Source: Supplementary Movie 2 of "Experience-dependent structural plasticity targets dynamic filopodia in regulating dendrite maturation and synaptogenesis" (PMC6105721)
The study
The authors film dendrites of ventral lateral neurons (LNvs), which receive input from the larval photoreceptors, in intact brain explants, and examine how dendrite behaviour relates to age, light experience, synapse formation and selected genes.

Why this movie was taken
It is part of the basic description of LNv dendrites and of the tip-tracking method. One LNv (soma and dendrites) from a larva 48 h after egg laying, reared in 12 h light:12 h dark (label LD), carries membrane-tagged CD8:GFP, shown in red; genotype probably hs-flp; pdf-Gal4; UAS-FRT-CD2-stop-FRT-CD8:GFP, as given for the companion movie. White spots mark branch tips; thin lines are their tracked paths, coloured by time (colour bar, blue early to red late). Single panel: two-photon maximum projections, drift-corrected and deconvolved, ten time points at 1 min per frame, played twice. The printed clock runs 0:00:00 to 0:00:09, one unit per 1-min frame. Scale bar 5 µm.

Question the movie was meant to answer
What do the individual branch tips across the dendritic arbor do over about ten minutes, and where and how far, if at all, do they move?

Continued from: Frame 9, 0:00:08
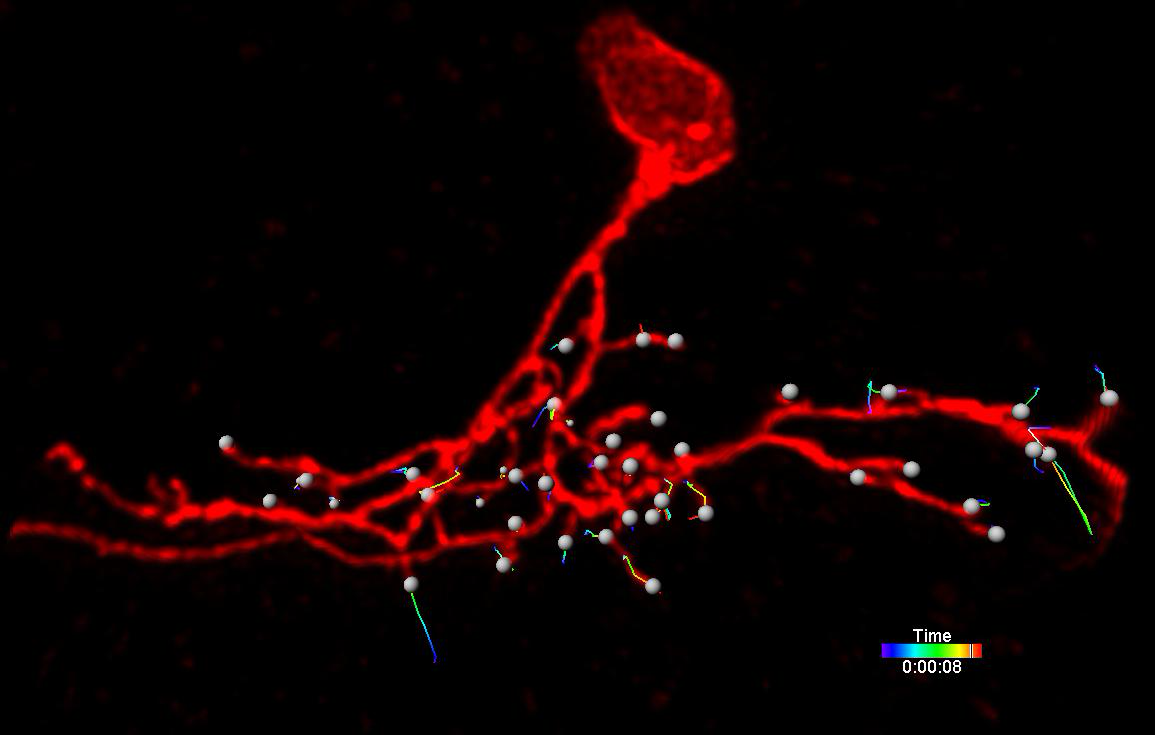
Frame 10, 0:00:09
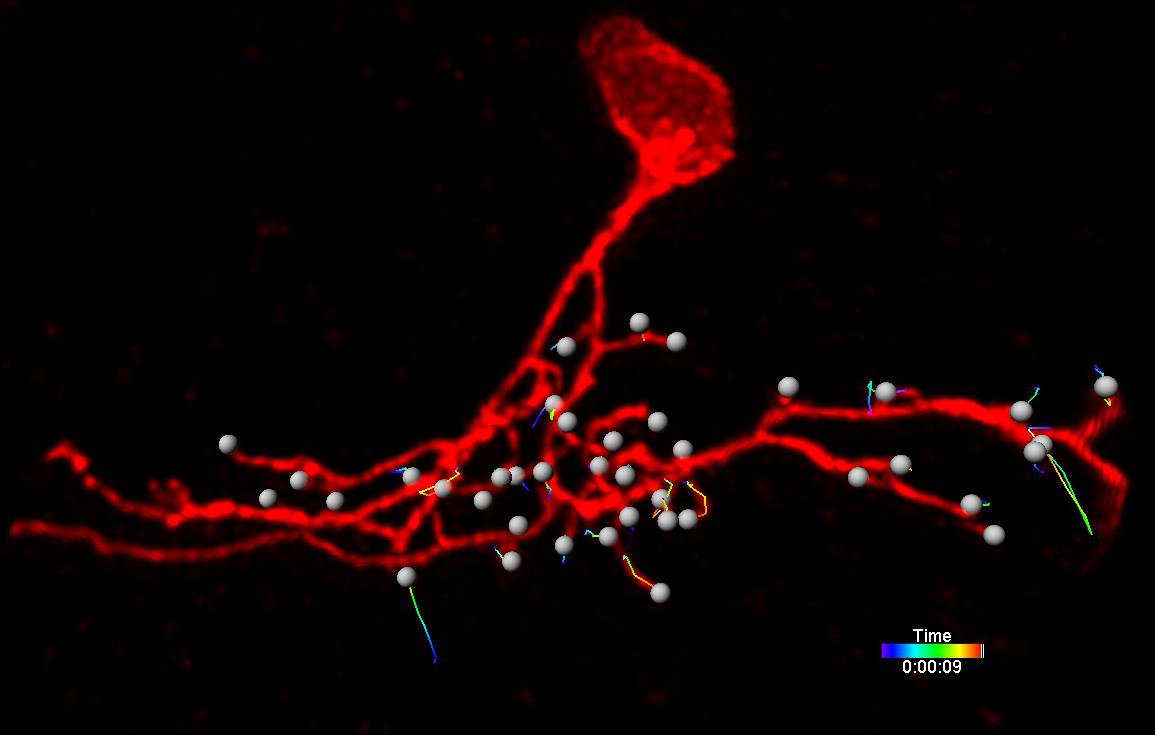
The neuron now mobilises a tip that had stayed quiet for eight minutes. On the side branch near the primary neurite, the inner tip moves about 0.6 µm away from the shaft as a short membrane-labelled spur, a new small extension, while its outer partner stays still. So its long quiet need not have meant a permanent anchor, although one step at the end of the recording cannot show whether the spur lasts.

The process near the looped end withdraws only about 0.4 µm more and is now almost back at its parent branch, completing a probe-like excursion of about six minutes. The long filopodium-like twig loses another 0.3 µm, leaving a short stub, while the twig below the centre extends by about 0.3–0.4 µm. At the centre's edge, the curved new twig turns and its tip moves about 0.7 µm back beneath the centre. Another lower-fork tip draws back by about 0.4 µm.

Main branches hold throughout. Over ten minutes, most tips stay within about a micron, while a few twigs grow or shrink several microns, probably through locally controlled actin turnover.

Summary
This LNv keeps a stable dendritic framework while some of its fine terminal twigs grow and shrink independently. CD8:GFP shows the membrane outcome; local actin turnover is the probable driver, but it is not imaged. From 0:00:00 to 0:00:09 the primary neurite and main branches hold their layout.

The long filopodium-like twig retracts about 3 µm, fastest between 0:00:01 and 0:00:05 and then with pauses, leaving a short stub. Near the looped end, a process advances more than 4 µm between 0:00:03 and 0:00:05, then withdraws almost to its parent branch by 0:00:09. On the upper branch, a rising twig and a hooked twig grow toward each other from 0:00:02 and form a closed ring by 0:00:06. Below the crowded centre, a twig that was nearly static until 0:00:05 lengthens by about 1.5–2 µm in steps, and two new twigs sprout at the centre's edge at 0:00:07. A lower-fork tip reverses direction several times.

Neighbouring tips often behave differently, so whole-tissue drift explains little. In other developing neurons, such turnover samples partners; no partner is labelled here, so that role is a guess.

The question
The movie answers this clearly in outline and partly in detail. Of about forty tracked tips, throughout the arbor, most end within about a micron of where they started. A minority move several microns by extending, retracting or both, and they lie among quiet tips on distal branches and around the centre. Frames 0:00:00 to 0:00:05 show the long twig's retraction; 0:00:03 to 0:00:09 show outgrowth and withdrawal near the looped end; 0:00:05 to 0:00:09 show the late extensions.

Crowding and projection hide whether some central moves are growth or sliding, and the flat view hides movement in depth. The faint process beyond the loop fades along its whole length while the soma stays bright, so it probably leaves the imaged depth and should not be counted as retraction. One cell over ten minutes cannot show how typical this is.

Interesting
The process near the looped end reverses after coming close to the neuron's own looped branch at 0:00:05, which might suggest self-avoidance. In the overlay-free companion projection of the same cell, however, its shaft crosses that branch and continues beyond it, so the two probably lie at different depths and contact need not explain the reversal. Knockdown of the self-recognition molecule Dscam1 left dendrite growth and spacing unchanged in five Drosophila interneuron types (PMC9417601), another reason for caution. I am fairly confident that apparent closeness is not evidence here; the three-dimensional stack could settle it.

The ring on the upper branch may be a meeting of two twigs of the same cell. Dendritic filopodia of cultured hippocampal neurons do touch each other transiently (PMC3788765). My confidence is moderate for the convergence, since both twigs grow toward each other, and low for contact, since overlap in projection would look the same. Super-resolution imaging could test whether the membranes touch.

Growth and retraction proceed in steps: the long twig nearly stops at 0:00:06 and resumes, and the twig below the centre pauses at 0:00:07. Tips may switch between assembly and disassembly or be held briefly by adhesion. I am moderately sure of the pauses but not of the cause. Imaging an actin reporter with membrane every few seconds would help.

The inner tip on the side branch near the primary neurite puts out a spur of about 0.6 µm at 0:00:09 after eight quiet minutes, while its partner stays still. Quiet may therefore be a reversible state. The spur itself is clear, but confidence in the wider idea is low, since this is one final step. Longer recordings with a synaptic marker could test whether synapse-free tips remobilise more often.

